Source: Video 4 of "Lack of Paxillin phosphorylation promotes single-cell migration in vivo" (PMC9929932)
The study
The authors transplant zebrafish melanoma (ZMEL) cells into the hindbrain ventricle of 2-day-old zebrafish larvae, image cells that have spread to the skin of the living, anaesthetised larva, and compare focal adhesion proteins there with the same cells in culture dishes.

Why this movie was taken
It is an example of the fluorescence recovery after photobleaching (FRAP) experiments, here on a transplanted cell in vivo; a companion movie shows a cultured cell. The ZMEL cell expresses zebrafish Paxillin, a focal adhesion protein, tagged with EGFP (the only marker, shown in grey). The red circle marks the single Paxillin-positive punctum targeted by a brief 405 nm laser pulse. By the methods, three frames precede the bleach. Single panel, single confocal plane, spinning disc microscope, 28.5°C, one image every 2 s for 5 min, played at 7 frames per second. Scale bar 10 µm. No clock is printed in the two frames seen.

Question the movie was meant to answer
How does the Paxillin-EGFP signal in the targeted punctum behave over time after photobleaching in a cell inside the living larva?

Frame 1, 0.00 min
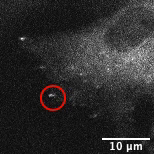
A melanoma cell in the larval skin is holding its surroundings through small Paxillin-containing adhesions, and this pre-bleach frame shows them at rest. Paxillin is a cytoplasmic scaffold: from work in cultured cells, it is recruited to clustered integrins, where it helps link matrix to actin and assembles signalling partners such as FAK. Individual molecules bind and leave continually, so an adhesion can keep its shape while its contents turn over.

Both pools are visible here. Unbound or loosely associated Paxillin-EGFP fills the thick cell body as a diffuse haze, dimmer in a rounded area that is probably the nucleus, and thins out toward the cell's edge. Concentrated Paxillin marks discrete puncta, mostly near the periphery: the brightest sits at the tip of a tapering protrusion, with fainter ones along the margin. The targeted punctum, a little over 1 µm long, is still bright and stands well clear of the cell body, so little cytoplasmic haze overlies it.

The laser will destroy EGFP fluorescence there, ideally leaving the adhesion intact. Any return must then come from unbleached Paxillin replacing bleached molecules, so its speed and extent will report exchange, unless the adhesion itself disassembles, grows or leaves the focal plane. The unbleached puncta serve as useful comparisons.

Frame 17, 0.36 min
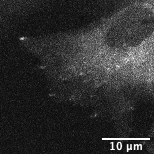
The targeted adhesion keeps its place at the cell margin but has lost most of its fluorescent Paxillin: only about 40% of its opening signal remains, as a faint streak of the same length. The tip adhesion and the next marginal punctum hold their positions and brightness, and the cytoplasmic haze persists, so the loss is local rather than cell-wide fading.

Photobleaching is almost certainly the cause. This is the first new image after the circled one, the drop falls on the circled site alone, and the companion cultured cell loses its circled punctum at the same step. A focal shift or adhesion disassembly would not be expected to single out this site so abruptly. The remaining signal is Paxillin-EGFP that escaped the pulse, or unbleached molecules that have already exchanged in; one frame cannot separate these. The streak itself argues that the adhesion is still there to be refilled.

The opening image is held unchanged until 0.34 min, so its steadiness says nothing about adhesion stability. Recovery time is best counted from here.

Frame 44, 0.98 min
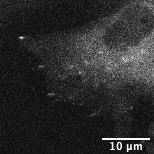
The targeted adhesion refills with fluorescent Paxillin, and most of the gain comes early. The circle is not drawn here, but the target is the second marginal adhesion back from the protrusion tip. Its signal climbs from under 40% of the opening level, is halfway up after roughly 10–15 s, and levels off by about 0.75 min, some 25–30 s after the bleach. The final images of the interval add little.

The adhesion brightens without shifting relative to its neighbours and keeps much the same length, a bright outer head with a tail pointing into the cell. Its scaffold therefore probably survived the pulse while bleached Paxillin left and unbleached molecules bound from the cytoplasmic pool, which still fills the cell body. Recruitment of extra Paxillin could add to the gain. A focal shift alone fits less well, because the tip adhesion dims only slightly and its nearest marginal neighbour barely changes. A more distant punctum looks drawn out into a slanted streak in some images, but it does not stay longer.

The level reached is roughly three-quarters of the opening brightness, so part of the bleached Paxillin may exchange more slowly.

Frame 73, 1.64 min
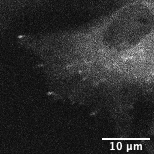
The targeted adhesion keeps the fluorescent Paxillin it regained, and its visible refilling now seems to be over. Over these roughly 40 s its brightness wavers from image to image around a flat average, close to three-quarters of the opening level. It ends as a compact bright head with a fainter tail pointing into the cell. Such a plateau means that incoming and departing Paxillin-EGFP are near balance. The shortfall could be a slowly exchanging fraction, as in cultured epithelial and bone cancer cells, where paxillin recovers to only about 60% of its pre-bleach level over some six minutes (PMC6639384), but a single opening image and slight fading leave that estimate loose.

The unbleached neighbour between the target and the tip holds its brightness at first, then drops by about a third near 1.3 min and stays weaker, probably because it is losing Paxillin, although a local focus change could also dim it. The target therefore recovers among adhesions that are themselves remodelling, so net assembly may contribute to its signal. The tip adhesion persists, and all the marginal puncta shift together by only about 0.2 µm, which suggests slight drift of the cell or larva rather than adhesion sliding.

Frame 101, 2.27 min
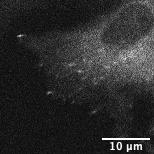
The targeted adhesion is holding a near-steady amount of fluorescent Paxillin, which supports the plateau. Over another 40 s or so its bright head persists at the same place on the margin, with no sustained climb, while its inward tail varies from image to image. Unbleached molecules are probably still binding and leaving, but once most of the readily exchanging ones have been replaced, that exchange no longer changes the brightness. A steady signal therefore does not mean a static adhesion.

The tip adhesion also persists, slightly dimmer, so the cell keeps its anchorage there. The weakened neighbour flickers around its reduced level without vanishing. Farther back along the margin, a small punctum is becoming brighter, probably a young adhesion gathering Paxillin, although a slight focus change could also raise it. The puncta at the thin edge of the cell body only waver.

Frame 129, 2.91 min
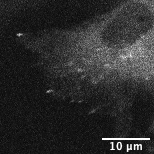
The targeted adhesion stays near its plateau, so fluorescent Paxillin is probably still arriving about as fast as it leaves. Its signal dips and returns over these roughly 40 s, ending as a bright, slightly elongated punctum. That last brightening is within the earlier wavering, so I would not read it as renewed recovery.

The cell appears to be redistributing adhesions around this stable site. The unbleached neighbour toward the tip falls to about half its opening strength, which favours net loss of Paxillin there. Farther back along the margin, the small punctum that had been brightening keeps gaining, while a fainter one beside it, present on and off since the start, merely looks clearer at the end. The slanted adhesion beyond them begins to gain Paxillin on its inward side. A slight focus change might explain any one of these, but gains and losses at nearby sites are harder to explain that way. The tip adhesion persists, and the puncta shift together by about 0.3 µm, suggesting drift rather than sliding. Near the nucleus, the brighter Paxillin patch flickers without a sustained change.

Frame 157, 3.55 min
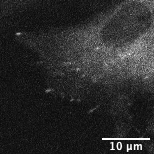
The targeted adhesion holds its regained Paxillin and edges slightly upward over these roughly 40 s, by less than a tenth on average. It wavers, is compact and bright shortly before the end, then finishes a little dimmer and more spread out in a single image. I read this as near-balance between arriving and departing molecules, perhaps with a little net assembly, rather than disassembly. The lasting plateau argues that the adhesion survived the pulse.

The slanted adhesion is the one that changes most: Paxillin spreads along its inward side while its outer end stays put, so its bright part lengthens from about 1 to 1.7 µm. It is probably elongating along an actin fibre, as nascent adhesions can do in other cells (PMC10325090), though actin is not labelled here. The small punctum nearer the target also stays bright, and the fainter one beside it varies in clarity. The weakened neighbour toward the tip is faint but detectable, so it has not fully disassembled. The tip adhesion persists and shifts with the target by about 0.3 µm in the same direction, again favouring drift over sliding. Near the nucleus, bright specks come and go without a lasting change.

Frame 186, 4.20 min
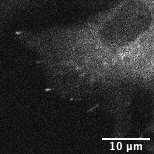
The targeted adhesion still holds its regained Paxillin, now for more than three minutes, and averages slightly brighter than before, at about four-fifths of its opening level. This slow gain, after the fast refilling had levelled off, could be net Paxillin recruitment, exchange of a slower fraction, or a slight focus change. It ends as a compact, bright punctum similar in brightness to the unbleached tip adhesion. That does not show complete recovery, because the tip has itself lost about a fifth of its signal, through photofading, focus or loss of Paxillin.

Neighbouring sites keep remodelling. The slanted adhesion extends a little farther inward, its bright part now about 2 µm long at the same angle. Of the two small puncta farther back, the one nearer the target stays bright, while its fainter companion flickers and ends as a trace, as it has done before. The weakened neighbour toward the tip starts to regain a little Paxillin. The tip and marginal adhesions again shift together by about 0.2 µm, consistent with drift. Beside the nucleus, the brighter Paxillin patch changes texture but persists, perhaps as a local cytoplasmic pool or simply thicker cytoplasm.

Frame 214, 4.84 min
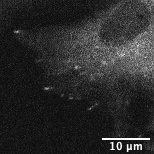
The targeted adhesion is still loaded with fluorescent Paxillin. Over these last 40 s it wavers without a sustained rise or fall, at close to four-fifths of its opening signal, and finishes as a bright head with a short inward tail. Overall, the punctum dimmed, refilled mostly within about half a minute, levelled off and later gained a little more, as expected if much of its Paxillin exchanges quickly with the cytoplasmic pool on a surviving scaffold. The shortfall allows for a slower fraction, but some of it may be fading, since the tip adhesion has dimmed as well.

Around it, the cell is probably building contacts. A small punctum becomes distinct just behind the target and gains Paxillin through the interval. The next one along the margin is now a bright spot. The slanted adhesion reaches about 2.3 µm and shows a second concentration near its inner end. The weakened neighbour toward the tip has regained some of its lost Paxillin, which fits a small contact whose content fluctuates better than steady disassembly. The punctum at the thin edge of the cell body brightens only briefly. A slight focus change could contribute to these gains. The tip and target again shift together by about 0.3 µm, consistent with drift.

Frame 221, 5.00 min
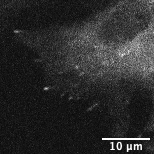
The targeted adhesion keeps its fluorescent Paxillin through these last 10 s or so, ending as a compact bright head with only a trace of its inward tail. That is within its earlier wavering, so arrival and departure of Paxillin still look near balance. The tip adhesion also persists, and neither site moves appreciably, so the cell keeps both of these peripheral contacts.

The possible new contacts persist too. The punctum just behind the target fades to a faint smear in the last image, but it is sharp in several of the images before, and its average over these seconds is as high as it has been. The one at the thin edge of the cell body likewise flickers without a lasting loss. Image-to-image noise is therefore large enough to mimic the appearance or loss of such small adhesions in any single view, and I read them as still present. The slanted adhesion holds its line and its extended length. Beside the nucleus, the brighter Paxillin patch stays in place while its specks change, giving no sign of a developing adhesion there.

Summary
Paxillin cycles between this melanoma cell's cytoplasm and its small peripheral adhesions, so an adhesion can persist while its molecules are replaced. At 0.00 min the cell has bright adhesions at its protrusion tip and at the target, weaker marginal ones, and a diffuse cytoplasmic pool. At 0.36 min, the first image after the bleach, the target keeps about 40% of its signal while the other adhesions barely change. It refills by about 0.75 min, plateaus at roughly three-quarters of its opening brightness, and creeps up to about four-fifths after 3 min. Unbleached Paxillin has probably replaced much of the bleached protein on a surviving scaffold.

Other sites remodel meanwhile. The neighbour toward the tip drops near 1.3 min, is faintest around 3 min, then partly regains its Paxillin. A slanted adhesion lengthens inward after about 2.9 min, and small puncta behind the target build up. The tip adhesion lasts throughout but loses about a quarter of its signal. Because the opening image is held until 0.34 min, recovery should be timed from 0.36 min.

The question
The targeted Paxillin-EGFP punctum recovers about halfway within some 10–15 s, levels off by 25–30 s and then stays near a plateau. The frames at 0.00, 0.36 and 0.98 min show the loss and return, and those from 1.64 to 5.00 min show the plateau. About 60% of the lost signal returns, or nearer three-quarters if the tip's dimming is taken as fading. The movie answers the question clearly in outline and approximately in numbers: only one distinct pre-bleach image is shown, the pulse itself is not, and noise, focus and fading blur the mobile fraction. One cell cannot show whether exchange is faster or slower than in culture.

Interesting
1. Target and tip end about equally bright (4.20 and 5.00 min), mainly because the tip dims by about a quarter; the target itself stays below its opening level. Yet the target gains some 10–15% between about 2.5 and 4 min, well after its fast recovery. A slow exchanging fraction or net assembly could do this. Confidence in the gain is moderate, since focus matters. Image z-stacks with a second adhesion marker, alongside unbleached controls.

2. The slanted adhesion grows from a punctum of about 1 µm into a line of about 2.3 µm. Its outer end stays put and Paxillin is added on the inward side, almost all after 2.3 min. It may be maturing along an actin bundle or a matrix fibre. I am fairly confident of the lengthening, but not of the cause. Image Paxillin with actin and collagen labels, then perturb contractility.

3. The tip adhesion, target and several other puncta shift together by almost 2 µm over the movie, with the nucleus moving similarly. Confidence in the shared shift is high. Larval drift is likeliest, but the skin beneath could be carrying the cell and its adhesions. Labelled skin cells or matrix would distinguish these from adhesion sliding.

